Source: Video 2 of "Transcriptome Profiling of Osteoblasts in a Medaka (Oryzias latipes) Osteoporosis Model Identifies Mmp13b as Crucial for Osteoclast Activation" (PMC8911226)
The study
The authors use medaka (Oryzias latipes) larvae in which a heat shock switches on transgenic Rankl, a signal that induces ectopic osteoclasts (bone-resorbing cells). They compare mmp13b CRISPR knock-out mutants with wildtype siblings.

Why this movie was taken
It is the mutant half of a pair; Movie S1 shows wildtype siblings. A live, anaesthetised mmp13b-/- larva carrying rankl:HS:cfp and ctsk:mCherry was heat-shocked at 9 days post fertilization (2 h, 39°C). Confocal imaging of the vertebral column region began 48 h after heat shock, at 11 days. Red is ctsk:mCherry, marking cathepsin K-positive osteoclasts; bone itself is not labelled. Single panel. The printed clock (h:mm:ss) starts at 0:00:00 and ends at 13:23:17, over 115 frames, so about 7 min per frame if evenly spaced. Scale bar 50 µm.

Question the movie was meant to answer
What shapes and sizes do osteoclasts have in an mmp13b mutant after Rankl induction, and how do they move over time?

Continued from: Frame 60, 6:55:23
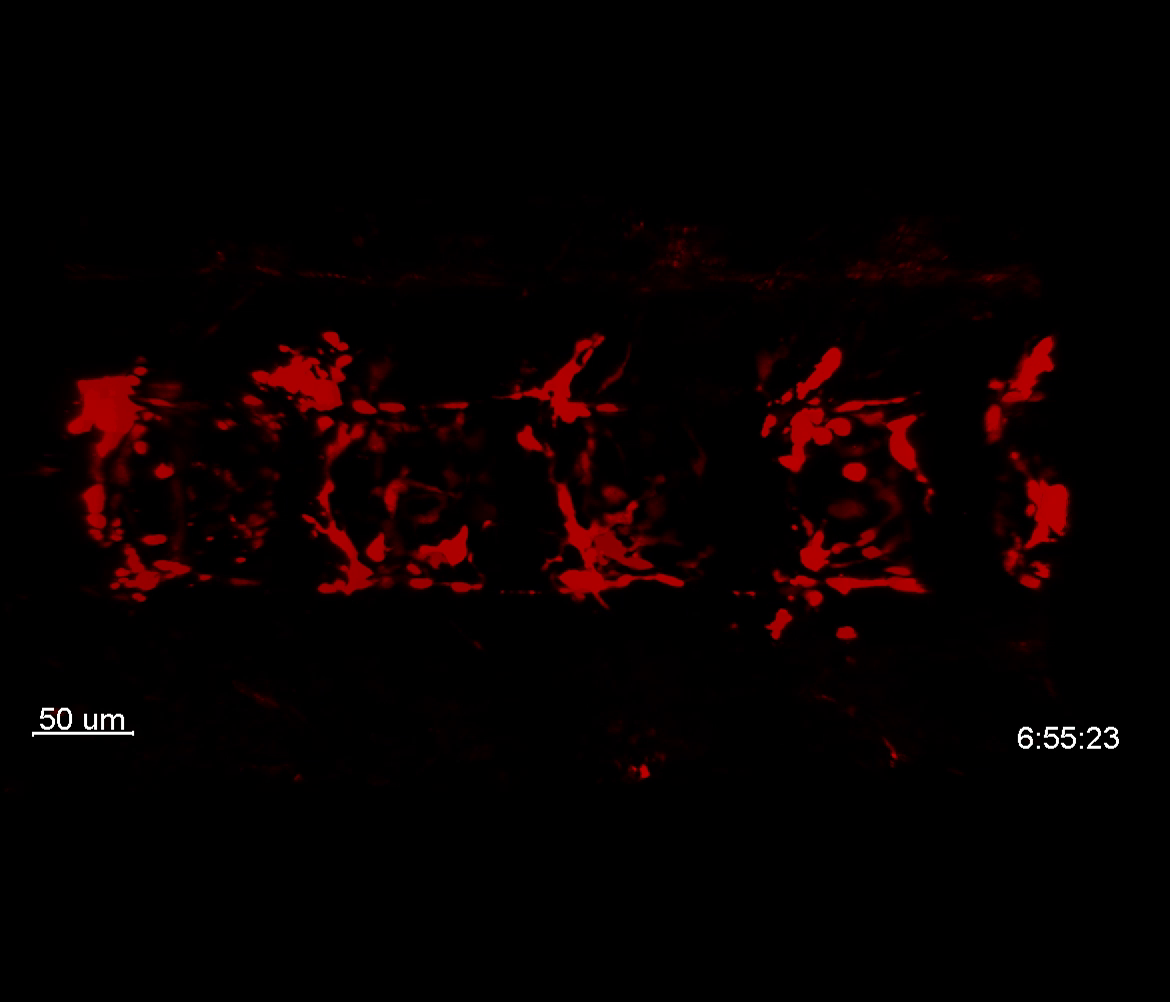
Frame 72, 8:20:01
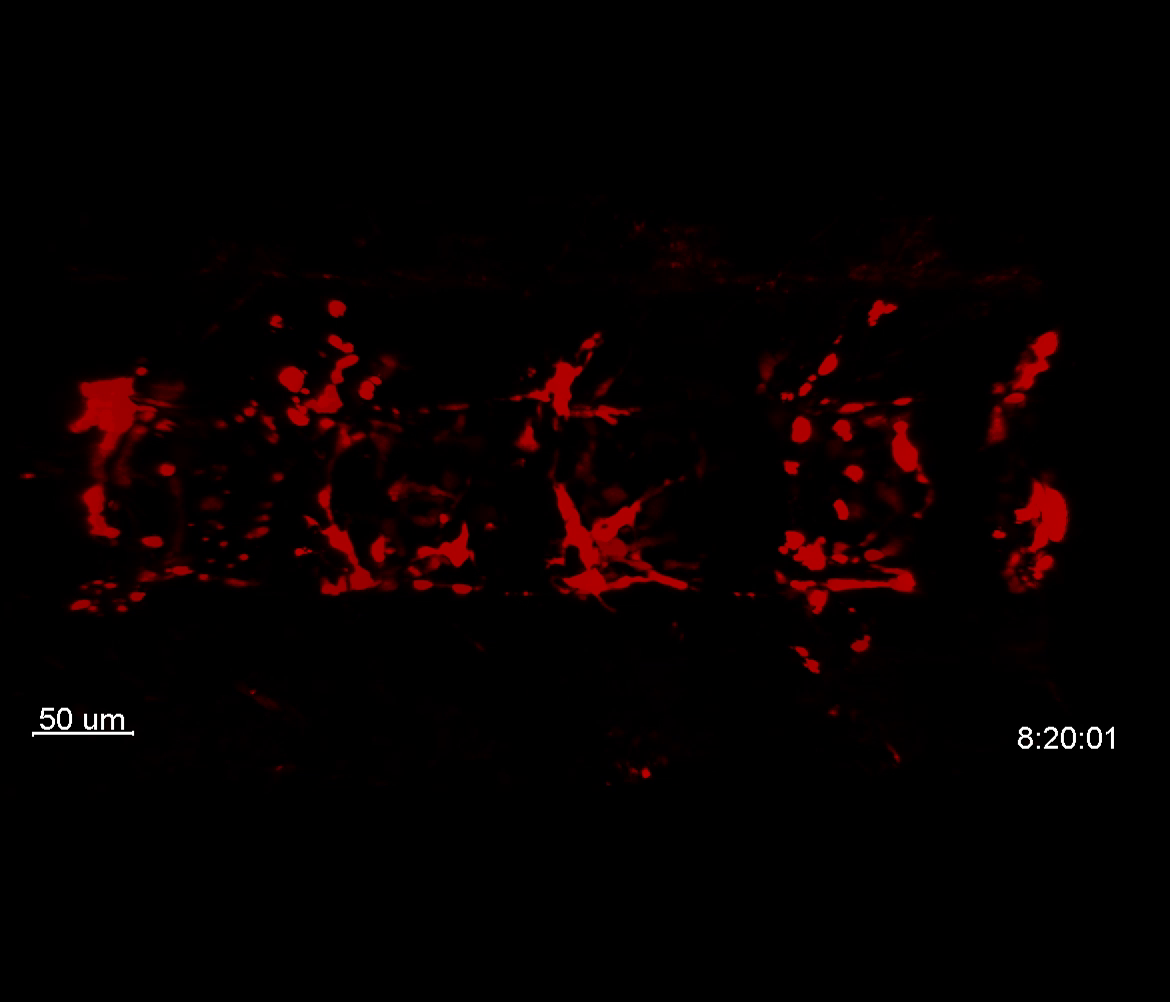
Osteoclasts in several vertebrae are breaking up into small, separate bodies, and some of these then crawl, favouring fission or separation of clustered cells over simple death. In the most active segment, the dorsal mass breaks into compact pieces between about 7:09 and 7:37. One piece from its ventral end moves about 20 µm down the centrum margin and reaches the ventral group by 7:45, while another crosses about 35 µm of centrum. The rod draws out into a chain whose leading body advances about 30 µm dorsally and becomes lobed, so that earlier union was temporary. Below this centrum, the lobed body that had just gathered divides again within 7 minutes and its pieces spread ventrally.

The second segment's dorsal mass also splits, and rounded bodies emerge from the first segment's ventral group. Actomyosin pinching of thin necks probably drives this. Mouse osteoclasts split into motile osteomorphs over 5 µm wide, whereas their apoptotic fragments are smaller and immobile (PMC7938889); the crawling bodies here, about 8–10 µm across, fit the former. Dying osteoclasts carried inside macrophages could also move, and imaging stress could contribute to rounding.

The third segment's ventral osteoclast instead stays branched and extends a straight process across the centrum, so fragmentation is not uniform. The wildtype sibling movie shows no comparable breakup at this time, but one larva of each genotype cannot establish that Mmp13b loss is the cause.

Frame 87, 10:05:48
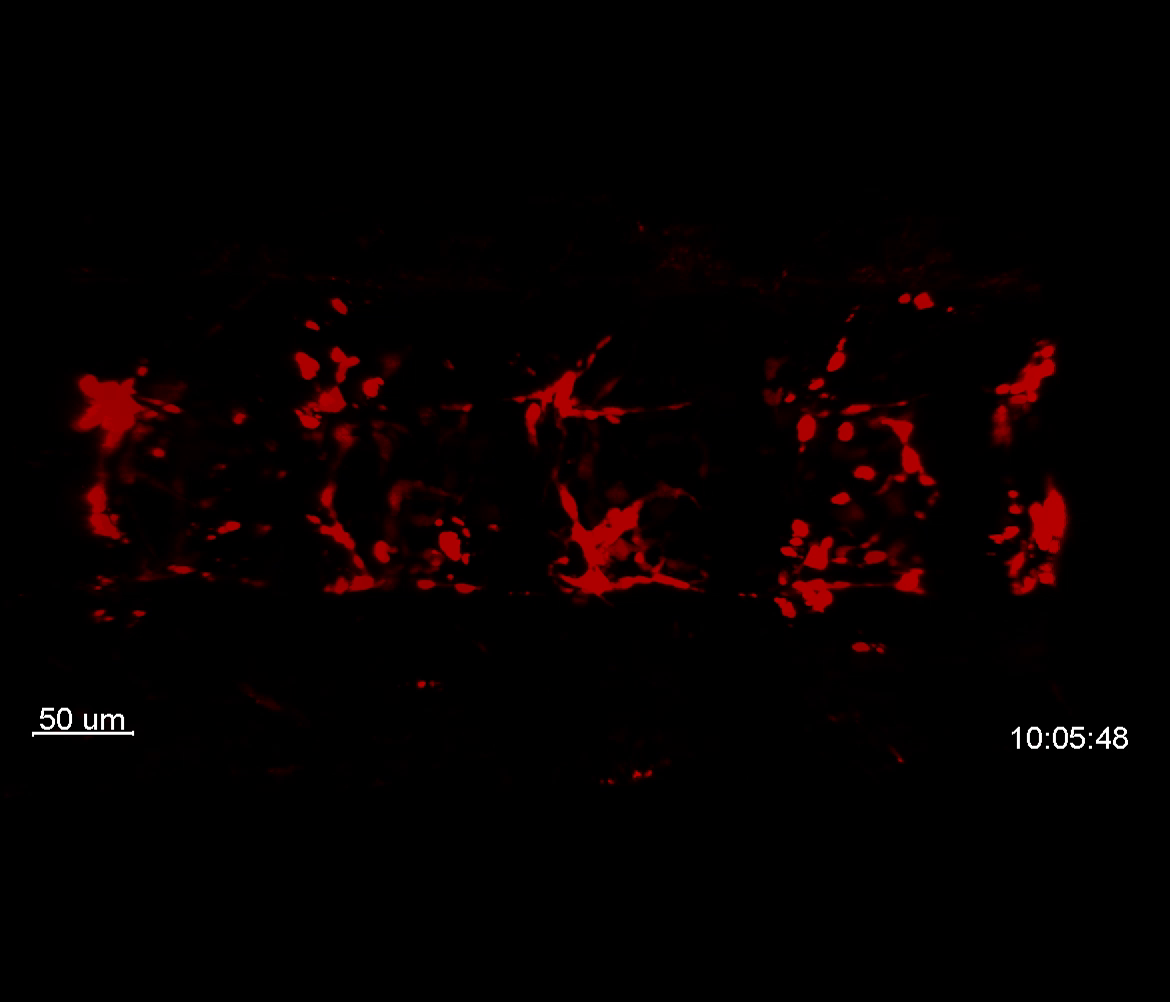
The osteoclasts continue to fragment, but some pieces rejoin larger cells, so the breakup is not one-way. In the most active segment, pieces scattered below the centrum draw together and return about 35 µm to its ventral margin within 21 minutes, where they join a growing cluster, which suggests crawling bodies rather than inert debris. The farthest dorsal body advances another 20 µm or so, mainly along the body axis, jumping between 8:55 and 9:02 as a smaller piece appears beside it. The large cell at the centrum margin narrows to a waist, while the ventral rod thins to a thread; both look like incomplete fissions.

In the last segment, the ventral mass sheds a body by 8:41 and its lower part breaks up, and the second segment's large centrum cell breaks into rounded pieces by 10:05, so fragmentation has spread. The third segment's osteoclasts stay branched: the dorsal cell takes in a neighbouring body as a lasting arm, by fusion or overlap, and lengthens a process along the centrum. In the first segment, small pieces keep dwindling, leaving apoptosis or loss from the imaged depth plausible.

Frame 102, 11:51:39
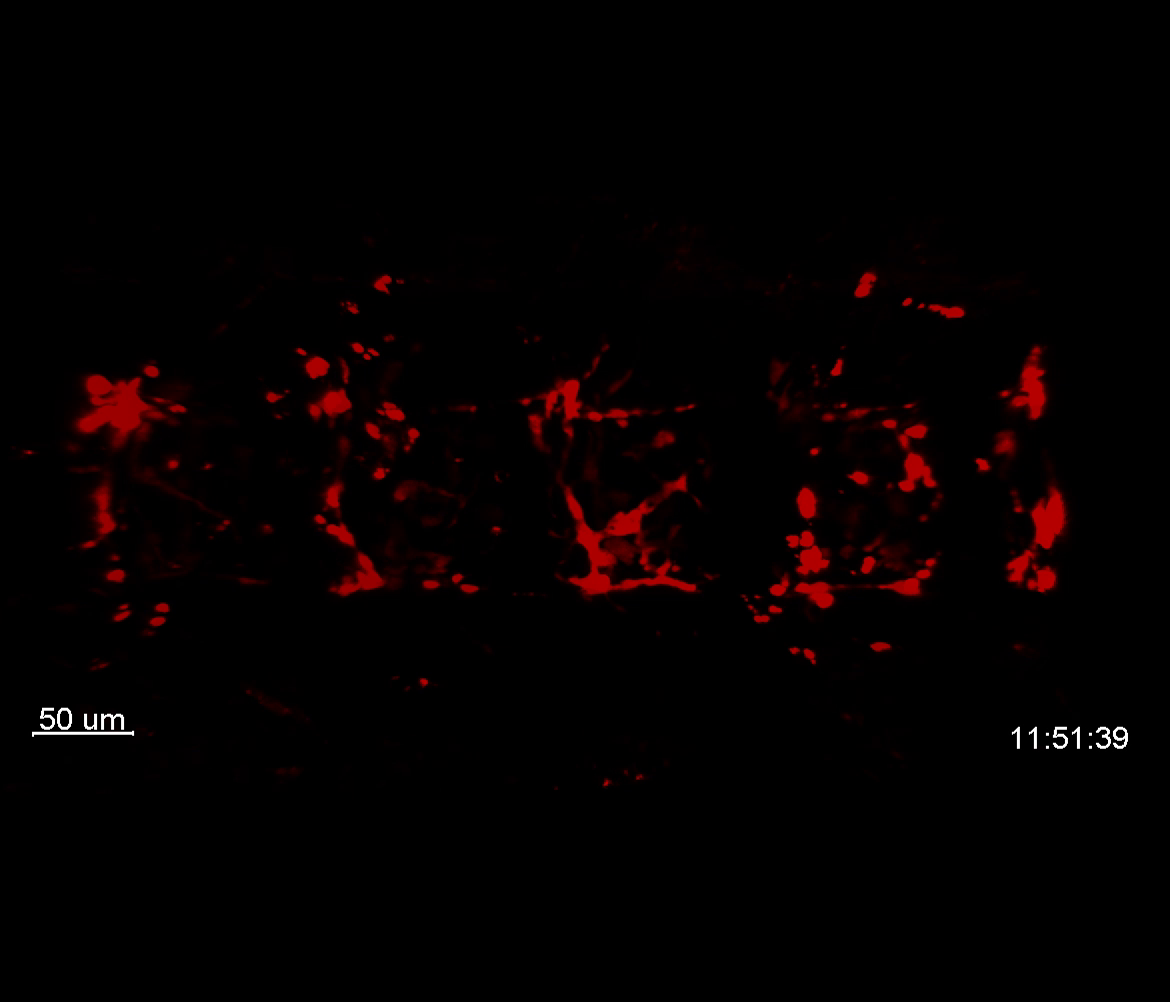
The osteoclast fragments now crawl farther, and two narrowings I called incomplete fissions prove reversible. In the most active segment, the waisted margin cell separates into two rounded bodies by 10:41, reunites by 10:55 into a thick column, then narrows and parts again. The ventral rod's thread refills by 10:34, thins, refills again by about 11:30 and thins once more by 11:51. Repeated fusion and fission, or touching cells sliding past each other, would both fit; separated osteoclasts can re-fuse in culture (PMC3349023).

A rounded body descends about 35 µm along the centrum margin toward the ventral cluster, mostly after 10:41. Dorsally, the largest body leaves the chain and travels about 35 µm by 10:34 to near the farthest dorsal body, perhaps along the same neural arch surface, while that farthest body draws out into a beaded chain. Second-segment bodies also advance dorsally, with some backtracking, while the pieces of the large centrum cell there dwindle, so death or exit from the imaged depth remains possible.

The third segment's ventral cell still holds its branches, extending one toward the centrum edge, but its dorsal neighbour's process becomes beaded. Motility thus persists without Mmp13b.

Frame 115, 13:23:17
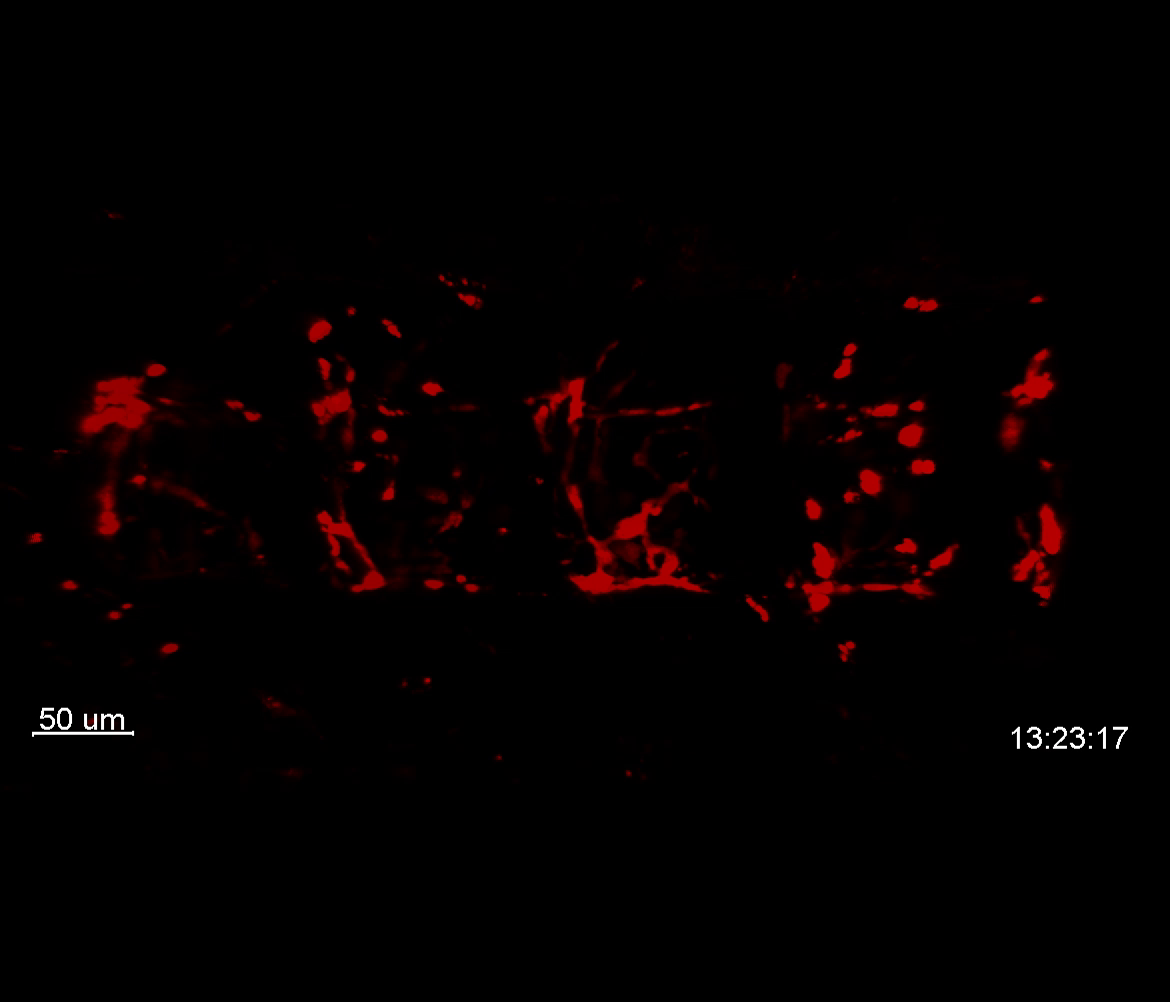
The osteoclasts end the movie still combining and dividing. In the most active segment, the margin pieces consolidate into one compact body by 12:19, which persists past 12:55 and then, within 14 minutes, gives way to separate rounded bodies. The sustained assembly fits temporary fusion, but tight clustering of distinct cells remains possible.

Far dorsally, a cluster of second-segment bodies travels about 40 µm along the body axis toward the next vertebra, mostly after 12:41, perhaps along a sloping neural arch or spine. Above the active centrum, the beaded chain contracts into two lobes. The body that had settled beside it, last to leave the dorsal group, turns back and moves about 30 µm ventrally in the last 14 minutes, dividing into two lobes as it goes.

The third segment's ventral cell stays anchored and branched while its processes close a small loop. Its dorsal neighbour's process refills, so the beading was not lasting breakdown. Nor is branching unique to this vertebra: the first segment keeps a large dorsal mass with a long, thin process across its centrum. Without Mmp13b, large branched and small motile forms therefore coexist. The wildtype sibling still shows large, net-like osteoclasts when its shorter movie ends, but one larva per genotype cannot establish a difference.

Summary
Rankl drives macrophage-lineage cells to become osteoclasts, which attach to bone, dissolve mineral with acid and digest collagen with cathepsin K. At 0:00:00, ctsk:mCherry-positive osteoclasts without Mmp13b already sit in segmental groups on the vertebrae, so early differentiation does not strictly need this protease. Until about 4:20 they mainly extend and retract processes in place, probably through actin and podosome turnover, and one large cell then breaks down. Around 4:30–6:00 a body leaves a dorsal mass and crawls up, then partly back, while first-segment centrum cells fragment. By about 7:37 large masses have broken into rounded bodies, and this spreads until 10:05. Some bodies crawl, some rejoin larger cells and others dwindle. Labelled area falls by more than half after 4:30. Fission alone should conserve cell volume, so death or loss from the imaged depth probably contributes. Bleaching could remove faint cells, although remaining cells stay bright on this near-saturated display. In this medaka model osteoclasts die from about 35 h after heat shock, are cleared by macrophages, and start to vanish by 3 days (PMC7657398). Resorption itself cannot be seen.

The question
The movie answers this well for one larva. Mutant osteoclasts range from rounded bodies of roughly 5–15 µm to branched cells or clusters spanning 50 µm or more (0:00:00, 2:34:37). Shapes are lobed, flattened, elongated or branched, and small rounded forms become prominent from about 7:00. Large cells mostly stay anchored and move their processes, while small bodies crawl about 20–40 µm, sometimes reversing; the clearest case comes just before 5:59:04. Rejoining and separation occur repeatedly. In the wildtype sibling movie, osteoclasts also reshape in place but form larger connected sheets and nets (largest joined area about 2,800–3,500 µm² in the first 7 h, against 1,100–1,900 µm² here). Small rounded bodies make up 4–9% of labelled area there up to 8 h, against about 15% here at 7–8 h; later the wildtype dims too much to compare. One larva of each genotype, without nuclear or membrane labels, cannot show that Mmp13b loss causes this.

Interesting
First, osteoclasts shift from large masses to small motile bodies, mostly between 4:20 and 7:40, and the wildtype larva shows no comparable shift. This could be osteomorph-like fission, since mouse osteomorphs accumulate when RANKL is blocked (PMC7938889) and the Rankl pulse may be waning. Macrophages carrying dead osteoclasts, imaging stress or the mutation are alternatives. Nuclear, membrane and macrophage reporters, a death marker, a second Rankl pulse and reduced illumination, in several larvae of each genotype, would separate these.

Second, the third vertebra's osteoclasts stay branched while neighbours fragment (10:05:48, 13:23:17), and the first vertebra keeps a large dorsal mass. Local bone, Rankl level or cell age might stabilise them. The contrast is clear, but in one larva. Labelling bone and rankl:HS:cfp across several larvae would test whether it recurs.

Third, small bodies repeatedly travel dorsally, as though using neural arches as tracks, and some return or move along the body axis. The travel is well supported, the route only a guess, because Rankl-induced osteoclasts often resorb these arches (PMC4770141). Imaging an osteoblast or bone label in three dimensions would show the surface, and tracking whether bodies start new resorption sites would test their function.

